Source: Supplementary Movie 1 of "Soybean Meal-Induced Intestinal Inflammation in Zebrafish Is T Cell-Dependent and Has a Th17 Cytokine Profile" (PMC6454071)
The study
The authors feed zebrafish larvae a control (fishmeal-based) or a soybean meal-based diet and examine immune cells in the intestine, by live imaging, cell counts and gene expression.

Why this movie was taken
It is the control-diet time lapse, the companion of a movie of a larva fed the soybean meal diet. The larva is Tg(lck:lck-eGFP), in which lymphoid cells are labelled green. It was fed in the "naïve" scheme: first food at 5 days post fertilization, experimental diet until 9 days. Larvae were anaesthetised with tricaine, mounted in low-melting agarose and imaged live on a Leica SP8 confocal microscope (40x or 60x). Single panel: green eGFP over a grey background that appears to be transmitted light. The field is the intestine; the bright green band at the top edge is not identified. Frame interval, total duration and scale are not given.

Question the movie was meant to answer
How do lck+ cells in the intestine behave over time, in shape and position, in a larva fed the control diet?

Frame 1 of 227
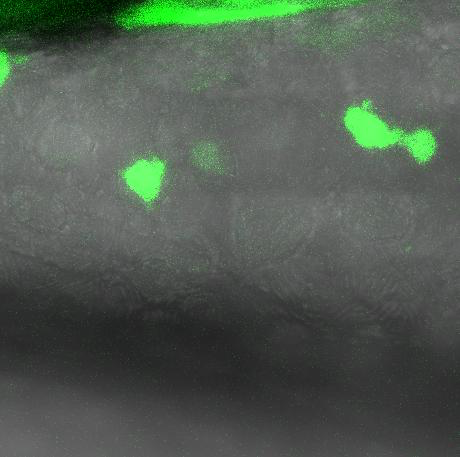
The wall of a larval zebrafish intestine holds a sparse set of lymphoid cells, reported by eGFP under the lck promoter. Lck is the kinase that starts signalling from the T-cell receptor, but eGFP alone does not show that these are T cells. In adult zebrafish spleen about two thirds of lck-reporter cells are T cells and most of the rest are NK-like (PMC5340972), and lck-expressing gut cells include innate lymphoid-like cells, while larvae lack functional adaptive immunity (PMC12683212). In mice, gut intraepithelial lymphocytes are highly migratory and keep contacting the epithelium (PMC10189005). This movie gives the baseline under a fishmeal diet, against which soy-driven changes in motility or shape can be judged.

At the start the labelled cells are few and scattered, with no large cluster. One is compact and angular, with short blunt corners, a shape that fits either a resting cell or one probing locally. Another has a large body joined by a narrow neck to a smaller rounded lobe; it could be two touching cells, one cell squeezing through a gap, or a late division. A cell cut off by the field edge extends a short process, and a faint neighbour of the angular cell probably lies out of focus. A single frame cannot show who is moving. The bright band along the tissue margin remains unidentified.

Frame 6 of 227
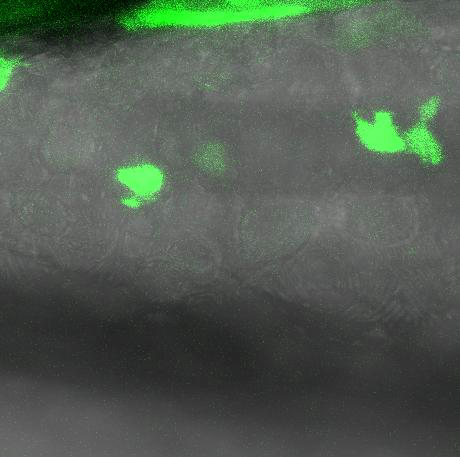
The lymphoid cells are actively probing their surroundings while largely staying in place. The angular cell pushes out a blunt process on one side, pulls it back over the next few frames, and then extends a small hooked one from a different side, its body barely displaced. This favours local probing over the resting state considered earlier. Such turnover probably reflects actin polymerizing at a transient front and myosin contraction withdrawing it, with no front lasting long enough to carry the cell away.

In the joined pair, the larger body raises two stubby projections while the smaller lobe sends out its own branch. Their connection thickens, then narrows again without breaking. Independent protrusions and the smaller lobe's dimmer eGFP favour two touching cells, although a single cell spanning different depths could look similar. The edge cell also reshapes its process, whereas the faint rounded neighbour hardly changes, so activity differs between cells even on the control diet.

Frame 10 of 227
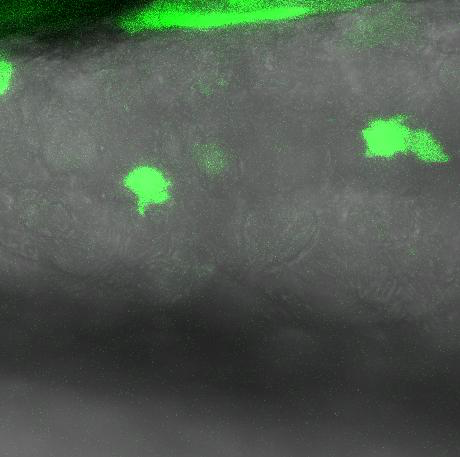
The dimmer cell of the pair re-polarizes without leaving its partner. It withdraws the branch it had raised while a thin process grows from its far side, so old and new fronts briefly coexist before the cell stretches away from the contact. The new process then shortens, and the body has barely advanced. In other leukocytes, competing fronts share a limited pool of actin regulators and membrane, so one often grows as another collapses; that probably explains this switch.

The brighter partner meanwhile retracts both stubby projections and becomes compact, with only small ruffles. The two stay attached, and their differing behaviour and steady eGFP difference strengthen the two-cell reading. The contact could be adhesion, or simply crowding in a shared space.

The angular cell extends two arms around an unlabelled gap, retracts, re-extends one, and ends with a single short spike, perhaps following the outlines of unlabelled neighbours. The edge cell's visible part loses its process and smooths. Probing continues, with little net travel.

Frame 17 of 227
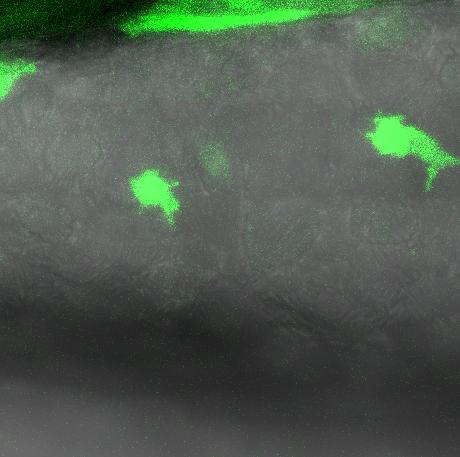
The cells keep turning over their fronts, but these now differ clearly in lifetime. The angular cell first bulges on one side, then absorbs the bulge while a slender process grows from the opposite side. That tip reaches beyond the cell's former outline, so it is a true protrusion rather than a trailing tail. It is soon withdrawn, and short stubs give way to a tapering process back near the first bulge. The body has hardly moved, so polarity probably reverses before adhesion and contraction can pull it along.

The edge cell instead builds one process along the tissue margin and keeps it for several frames, so the earlier idea that no front persists does not hold for every cell.

In the pair, the dimmer cell lengthens away from its partner, then forks into two thin tips, perhaps around an unlabelled cell. The brighter partner raises fresh short spikes, yet they remain joined. Their close apposition still leaves contact and overlap unresolved.

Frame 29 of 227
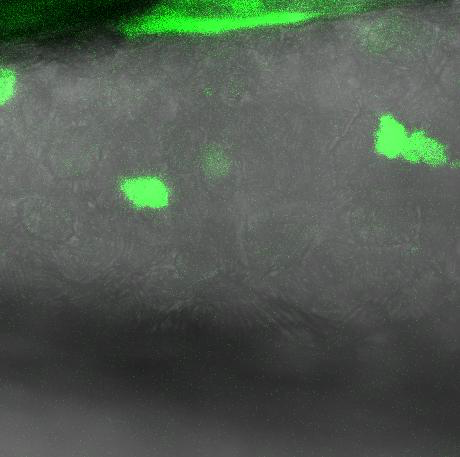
The lymphoid cells pass through a quieter, rounded phase and then start probing again, still without leaving their places. The angular cell draws in its tapering process and sends a thin, dim one from the opposite side. It then absorbs that too and becomes almost round, probably as cortical myosin tension briefly outweighs actin-driven protrusion. The rounding does not last: a short process reappears near the earlier site and is gone by the end, when the body has broadened the other way. Returning to previously probed sides suggests local surveillance, or confinement by unlabelled neighbours.

The edge cell loses its margin process, regrows a small one and rounds again, so its front was only somewhat longer-lived.

In the pair, the dimmer cell withdraws its fork and shortens into a lobe, while its partner smooths, then elongates upright. A notch now separates the bodies, supporting two cells, but they remain joined. Processes tilting out of the optical plane could exaggerate the quiet phase.

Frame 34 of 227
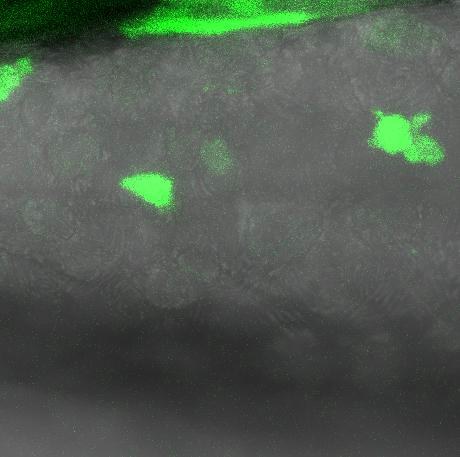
The lymphoid cells have left their quieter phase, and all the bright ones are sending out processes again. The angular cell pushes a broad lobe back toward a side it has probed before. The lobe narrows to a slender tip and is mostly drawn in, leaving a wedge-shaped body that has hardly moved. That order suggests cytoplasm flowed into an actin-built front, then drained back as contraction outpaced protrusion.

The edge cell extends a small knob on a thin neck toward the tissue margin. Over several frames the neck thickens into a broad process, as if the cell body were starting to follow its front, though much of the cell lies out of view.

In the pair, the brighter cell rounds up and sprouts fine spikes away from its partner. The dimmer cell loses its thin distal process and shortens, and a new dim branch rises beside the contact. Its brightness suits the dimmer cell, but a thin process from the brighter one would look similar. They remain joined.

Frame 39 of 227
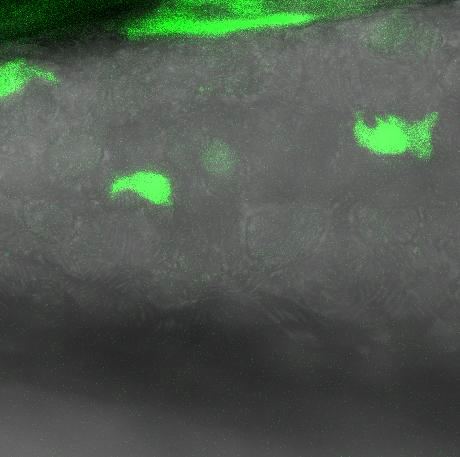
The dimmer cell of the pair redirects its protrusion alongside its partner, settling the earlier doubt about the new branch. As that branch lengthens, the original lobe narrows, and the two become one dim, forked body wrapped against the brighter cell. The branch is therefore most likely the dimmer cell's own, probably extended by actin growth while cytoplasm drains from the lobe. It then shortens, leaving a concave cell with two horns.

The brighter cell changes from fine spikes to broad arms on its far side. Two arms curve around an unlabelled gap, then give way to one upturned arm, suggesting it is feeling around a neighbour. The pair remain joined, even with fronts pointing apart.

The angular cell retracts its tip, then extends a longer, bent arm on the same side while its rear stays put, so this is stretching, not travel. The edge cell draws its broad process into a slender one reaching into the tissue, with little clear body advance yet. The faint neighbour stays round.

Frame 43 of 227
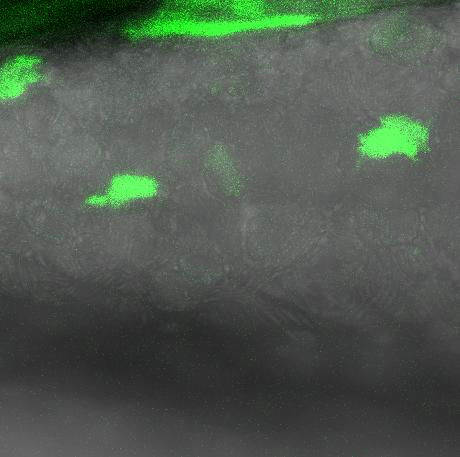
The angular cell turns a probe into a small step. Its bent arm curves further, then reaches out with a small knob on a neck so thin that the knob briefly looks detached. The neck refills as the body draws toward it and the rear edge clearly comes forward for the first time, while the tissue margin holds still. Probably the tip gained enough grip for rear contraction to push cytoplasm and nucleus after it; whether the cell keeps going is open.

The faint neighbour, until now round and quiet, stretches into a slanted, elongated shape, so it too is a motile cell, probably just out of focus.

In the pair, the dimmer cell loses its two horns as the bodies close up, and dim material spreads over the brighter one. Overlap in depth could look the same. A fine thread also appears on the brighter cell's far side.

The edge cell withdraws its slender process without following it and broadens toward the margin in blunt lobes.

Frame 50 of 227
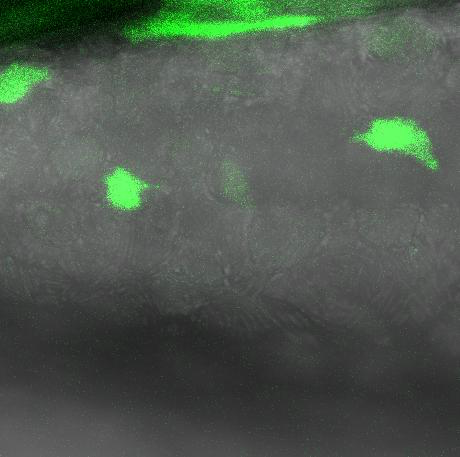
The angular cell's step stalls after it has carried the body forward. Its leading process shortens and is absorbed while the rear narrows to a short tail, so the cell passes through a triangular shape into a compact block. The body now sits about half a body width ahead of where it stood before the step, so the front probably lost grip after one advance rather than pulling the cell on. A fine thread then trails from the former rear toward where that edge used to lie; it could be a retraction fibre or a new probe.

The faint neighbour, by contrast, slides steadily along its long axis, away from the tissue margin, by nearly half a body width while the margin holds still. This strengthens the case that it is motile, although a changing tilt through the focal plane could contribute.

The pair first packs into one nearly round mass, then extends from opposite ends: a short spike from the brighter cell and a long, dim arm, most likely the dimmer cell's. That arm favours two apposed cells over a merger. The edge cell gathers its margin lobes into one slender process reaching into the tissue, then shortens it.

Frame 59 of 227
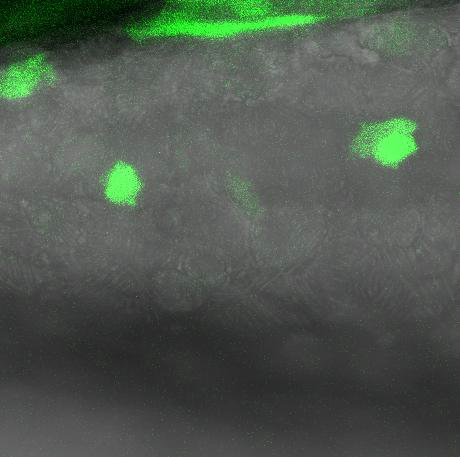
The joined lymphoid cells slide around each other, and this is the clearest sign yet that they are two cells. The dimmer one pulls its long arm back into a broad, rounded lobe against its partner, then within the last couple of frames its material appears over the top and opposite side while the brighter body shifts the other way. Probably it crept across its partner at a slightly different depth, so their contact is loose enough to remodel. A single cell replacing one thin sheet with another remains a weaker alternative.

The angular cell draws its fine thread back through a short taper, then briefly raises small processes on the opposite side before rounding into an oval. That side-switching again yields almost no travel.

The faint neighbour keeps gliding away from the tissue margin along its long axis, the only sustained movement here. The edge cell shortens, then spreads into two dimmer lobes, probably by thinning or shifting in depth.

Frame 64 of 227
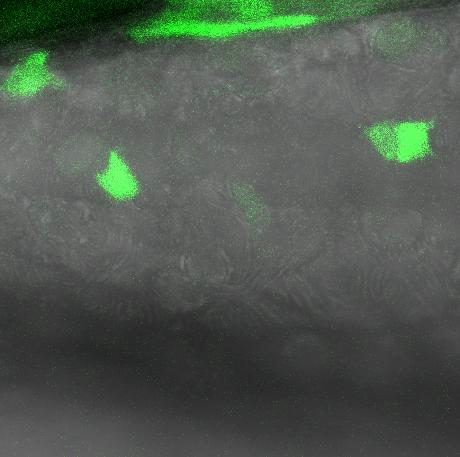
The dimmer cell completes its passage over its partner and settles on the side opposite its old one, with a nearly straight boundary now dividing the two. This strengthens the two-cell reading and my idea that the dimmer cell crept across: the arc of dim cytoplasm over the top has drained to the new side, and the brighter cell fills the place the dimmer one used to hold. The exchange rests on eGFP level marking the same cell throughout; a swap of focal depth is a weaker alternative. The dimmer cell ends tapered outward and its partner bears two short horns opposite. Both have then shifted by about a third of a body width toward the brighter cell's side while the tissue margin holds still, so they probably move as a unit.

Unlabelled round bodies briefly appear beside the brighter cell and then vanish, perhaps cells or particles passing through a fluid-filled space.

The angular cell rounds, then sends a tapering process toward the margin with little body advance. The edge cell, now almost clear of the field edge, turns its two lobes into separate processes; the one reaching into the tissue lengthens, then shortens, while the margin-directed one persists. The faint neighbour continues its slow glide.

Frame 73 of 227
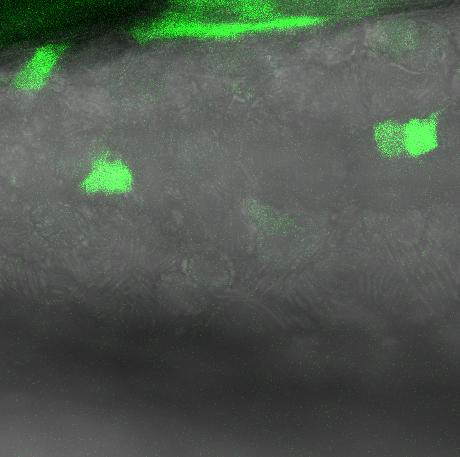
The edge cell commits to a single direction, while the other bright cells keep trading fronts. Its margin-directed process thickens as the body narrows behind it; a side branch into the tissue fades, briefly returns, then disappears, leaving a slanted rod with its rear drawn forward. Unlike its earlier probes, this front lasts long enough for the body to follow, probably because one actin-rich front outcompeted the other while myosin squeezed the rear. Whether it keeps travelling is open.

The angular cell's process swells into a knob on a short neck and is then absorbed as the body widens, splits briefly into two lobes, and spreads sideways. Its body shifts only slightly.

In the pair, the dimmer cell loses its taper and rounds up, while the brighter one pushes out a knob, then spikes, then a thin thread on its far side. A narrow cleft now marks their boundary, further supporting two apposed cells.

The faint neighbour moves a little further from the margin and flattens along a rounded unlabelled outline, perhaps guided by that surface.

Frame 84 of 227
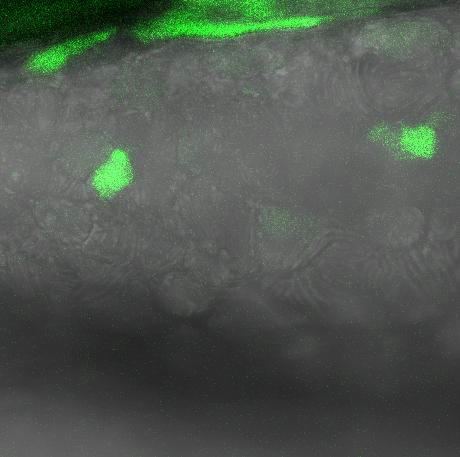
The edge cell keeps its single front and travels, answering the question left open last time. Its leading process lengthens into a thin taper along the tissue margin toward the bright band, and the thicker body swings into line behind it as the rear comes forward. The stable margin probably serves as a guiding surface, with actin growth at the tip and rear contraction feeding the body along.

The angular cell again reverses instead. A knob on a narrow neck reaches away from the margin and fills until the body tapers that way, then is absorbed as the cell rounds. Dim and then brighter processes rise on the margin side, and cytoplasm enters the last one, with little net travel.

In the pair, the dimmer cell stretches into a long, curved arm and shortens again, while its compact partner barely moves. They stay joined. The dimmer cell's remaining signal is weak, probably because it thinned or left focus. The faint neighbour rounds up, its glide now slight.

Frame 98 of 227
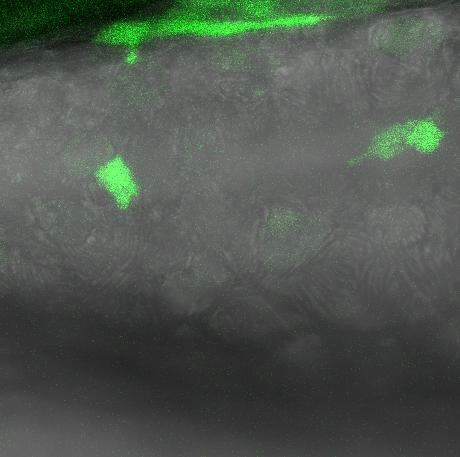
The edge cell finishes its run along the tissue margin and reaches the bright band, so its polarity held long enough for sustained migration. Its rear keeps coming forward until the body sits at the band's end. Their signals now merge, so contact and overlap in depth cannot be told apart. A small knob on a thin neck then pushes into the tissue beneath, most likely the edge cell's own new probe as it stops or turns.

The angular cell briefly sends processes toward and away from the margin, withdraws both and becomes compact, then builds a blunt one away from the margin. Its body shifts only slightly, suggesting that neither competing front won at first.

In the pair, the dimmer cell first bunches into a lobe, then stretches outward with a thin tip while its partner rounds up, still attached.

The faint neighbour has stopped gliding. It now forms a compact cap on the rim of a larger, rounded and more weakly fluorescent body, which was faintly visible at that spot before the cell arrived. The two signals overlap but remain distinct, so the cell has probably come to rest against that body.

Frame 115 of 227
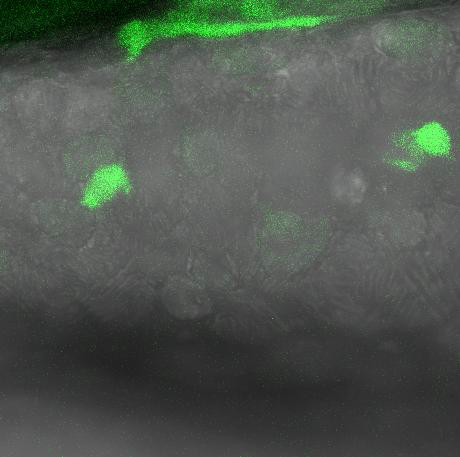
The angular cell swings its polarity around instead of following the front it had been building. Its blunt process hooks, shortens and is absorbed, then a thin, knob-tipped process appears on another side and fills within a few frames. The body lengthens behind it and the old rear comes forward slightly, leaving a small spur. Probably new actin growth and adhesion captured the cell's contractile flow, though this is still mostly reorientation.

The edge cell draws its rear closer to the bright band and rounds up. It repeatedly extends and withdraws a process into the tissue beneath from nearly the same place, so it has probably switched from migration to local probing.

The dimmer cell of the pair loses its long tip, broadens, raises an upward process, then ends as two dim strips around an unlabelled gap. It may be wrapping a neighbour or leaving the focal plane; fragmentation is not established. Its partner sends out one long process, then rounds. The faint neighbour stays parked as a cap on the rim of the rounded body, with no net movement, so its glide has given way to a pause.

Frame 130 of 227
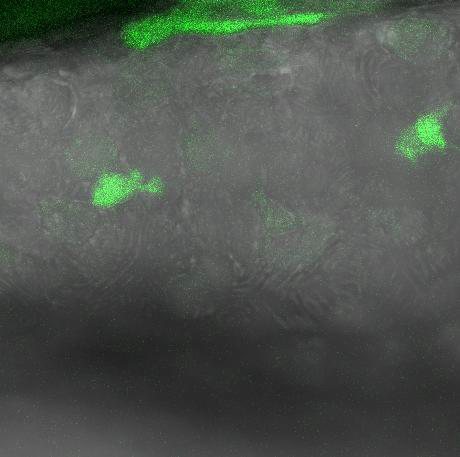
The dimmer cell of the pair refills into one continuous body, so the two strips seen last time were a thinned or partly out-of-focus cell, not fragments. It broadens beneath its partner, briefly extends a thin process, rounds with a clear boundary between the two, then thins again. The brighter cell first spikes toward one side, absorbs that spike and stretches a tapering process from another, still attached.

The angular cell abandons its earlier front and becomes a compact oval. It then bulges on the side facing the pair and pushes out a knob on a narrow neck, its body edging that way. Rounding probably redistributed actin and contractile activity before a new front won; whether the cell follows is open.

The edge cell withdraws its tissue probe, and its signal spreads along the bright band, perhaps because the cell is elongating on that surface.

The faint neighbour begins to repolarize after its pause: its cap sharpens into a triangle whose tip points away from the rounded body and back the way it came, though its body has not yet moved. Unlabelled bodies appear briefly at changing places, consistent with passing cells or particles.

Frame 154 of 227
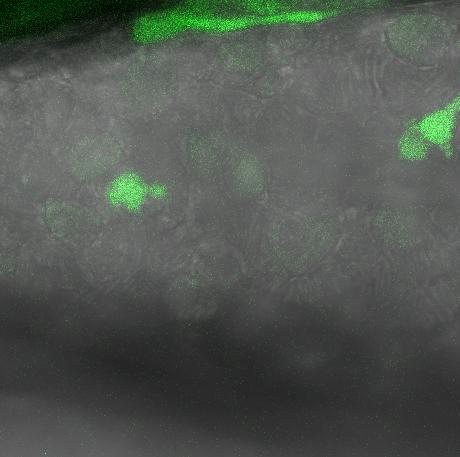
The deep, dim cell leaves its resting place and migrates back toward the tissue margin. Its pointed front first lengthens while the body stays on the rounded outline, then the whole cell stretches into a slanted streak, lets go, and gathers as an oval about a body width nearer the margin, leaving the weaker rounded outline behind. This is the former glider retracing the slanted line it took outward, so after a long pause its polarity has reversed. The repeated line may mark a path between unlabelled neighbours, but that is a guess.

The angular cell absorbs its knob, stretches from both ends, then draws in its thin tail and becomes compact before sending a new knob toward the pair. Its rear ends about a third of a body width forward, so repeated probing on one side now yields slight travel, probably because the rear detached and contracted.

The dimmer partner tapers outward, then rounds up behind a clear notch, still touching the brighter cell, which extends two fresh processes. The edge cell's signal smooths and shortens along the band, with at most a brief, small cone toward the tissue.

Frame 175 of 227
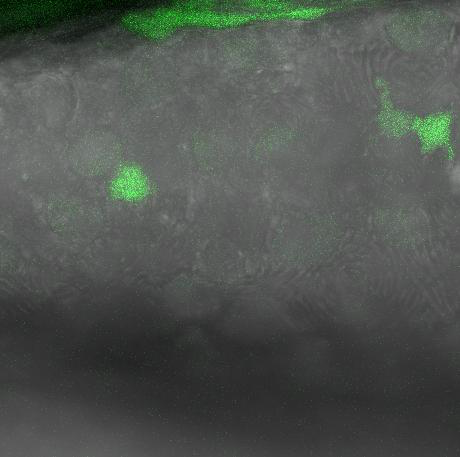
The dimmer cell of the pair pulls away from its partner, nearly breaking a contact that has lasted the whole movie. Early on it sits broadly against the brighter cell, then spreads a faint process from its far side. The process becomes a hooked arm, swings toward the tissue margin and lengthens, while the body follows by roughly half its width. Actin growth at this front and rear contraction probably peel the contact down to a narrow bridge. The bridge's stronger eGFP suggests it is the brighter cell's spike, still touching. This supports two separate cells with remodelable adhesion over a single lobed one. The brighter cell withdraws its old taper, rounds and sprouts short spikes, with little travel.

The angular cell absorbs its knob, briefly trails a tail and becomes compact, shifting slightly toward the margin. The deep, dim cell stretches and continues that way, reinforcing its identity as a cell. The end of the bright band bulges and sends out a taper along the margin, probably the edge cell probing again.

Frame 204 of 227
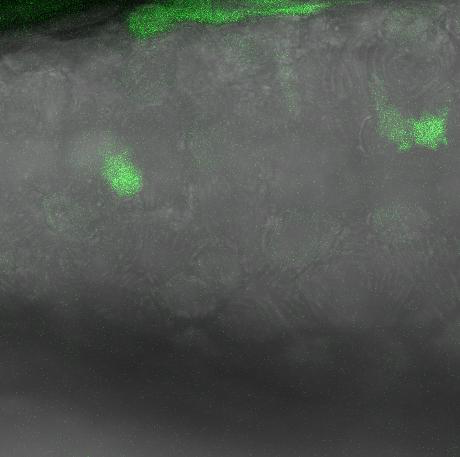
The dimmer cell of the pair almost breaks free, then re-establishes contact. It absorbs the margin-directed arm, pushes a knob from its far side, then gathers into a compact lobe, and for a frame or two a narrow cleft with little signal lies between the bodies. A thin foot then reaches under its partner across that cleft and the two join again. A taper away from the margin comes and goes, the contact thinning once more, before a new arm rises back toward the margin. The body ends almost where it began, so the peeling I described last time was a stretch rather than a departure. Probably weak adhesion, or confinement by unlabelled neighbours, lets the cells part and rejoin while actin fronts compete.

The deep, dim cell keeps migrating: it turns from a slanted streak to upright and glides on toward the margin, the only sustained travel here. The angular cell extends a margin-side process, rounds up, shows small corners, briefly puts out a knob on the side facing the pair, then stretches toward the margin again with a dim leading lobe and a slight body shift. The band's end, probably the edge cell, extends a fine taper along the margin, then withdraws it and rounds.

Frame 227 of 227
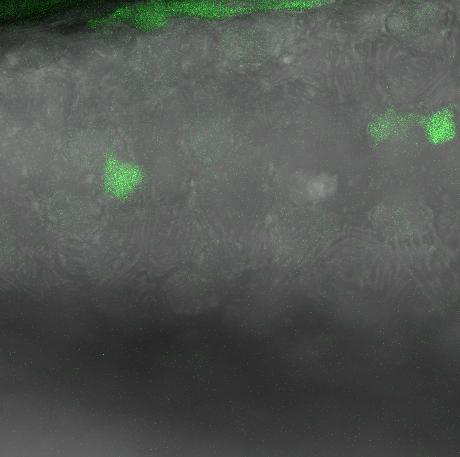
The pair comes fully apart, showing that these are two lymphoid cells rather than one lobed cell. The dimmer cell first swings its front away from its partner into a broad, hooked arm, then its body follows and an unlabelled gap about a third of a body wide opens between them, while the brighter cell draws back slightly. This goes well beyond the narrow cleft seen last time. Probably traction at the new front and rear contraction overcame a weak adhesion. The gap persists through most of the remaining frames, crossed only by faint, short-lived processes, before the dimmer cell sends a thin process back and the two appear joined again, though overlap in depth could mimic that touch.

The angular cell absorbs its margin-side lobe, rounds, briefly points the other way and ends triangular, with little travel. The deep, dim cell continues to the tissue margin and merges with a weakly fluorescent patch just beneath the bright band, after which it cannot be told apart. The band's end, probably the edge cell, extends another taper along the margin. On this control diet, the labelled cells stay sparse and keep changing shape; some mostly probe in place, while others make sustained runs and reversible contacts.

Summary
Lymphoid cells survey the larval intestine by continually building and withdrawing processes, probably through actin-driven protrusion and myosin contraction; only long-lasting fronts carry the body far. Times are frame numbers because the interval is unknown. The tissue itself drifts by about two thirds of a cell width, so distances here are taken relative to it.

The angular cell probes from frame 1 to 227, rounding and repolarizing repeatedly. Small advances add up: it ends a little over one body width from its start, most of this gained between frames 39 and 73. The edge cell probes while creeping into view until about frame 64, commits to one front by 73, and runs about two body widths along the tissue margin to the bright band by 98, where its signal merges with the band. The deep, dim cell is round and still until about 40, glides nearly two body widths away from the margin by 84, rests against a rounded body until about 136, then returns along much the same line and reaches the margin by about 212.

The dimmer cell of the pair passes over its partner to the opposite side between frames 57 and 61. The two stay joined until a narrow cleft appears at 187–188, rejoin, separate clearly at about 212–226, and appear to touch again at 227. All eGFP signals fall steadily by half or more, most simply by bleaching.

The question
In this control-fed larva, lck+ cells remain sparse and change shape constantly, alternating between compact and branched or tapered forms. Position changes differ between cells. The angular cell and the pair shift by only about a body width over the whole movie despite constant probing (1, 34, 64, 115, 227), whereas the edge cell (64–98) and the deep, dim cell (41–84, 138–212) make sustained runs. The pair shows reversible contact (1, 64, 175–227).

The movie answers the question partly. Shape dynamics are clear, but speeds cannot be given without interval and scale, depth movement is unresolved, and about five cells from one larva are visible. It cannot establish any diet effect, nor whether these cells are T cells or other lck+ lymphoid cells.

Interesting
First, the pair exchanges sides (57–61), then parts and rejoins (187–227). This could reflect weak lymphocyte adhesion or shared confinement. I am confident there are two cells and fairly sure of the exchange, which rests on brightness marking the same cell throughout. Fast volumetric imaging with photoconverted single cells and a membrane label would test both.

Second, two cells seem to follow tracks: the edge cell runs along the margin to the bright band, and the deep, dim cell returns along its outward line after resting on a rounded body. Both runs are clear; guidance is a guess. A similar thin band borders the tissue in the companion soy-diet movie, so the band is more likely a recurrent lining or autofluorescent layer than a chance cell. Vessel, muscle and matrix markers, with non-transgenic siblings to test autofluorescence, would identify it.

Third, eGFP level differs between partners throughout, and the dimmer one often makes longer arms. This could mark different lymphoid subsets or activation states, but depth could explain the brightness. Confidence is low. Combining lck with T-cell and innate lymphoid reporters, using depth-corrected intensity and tracking many cells, would test it.

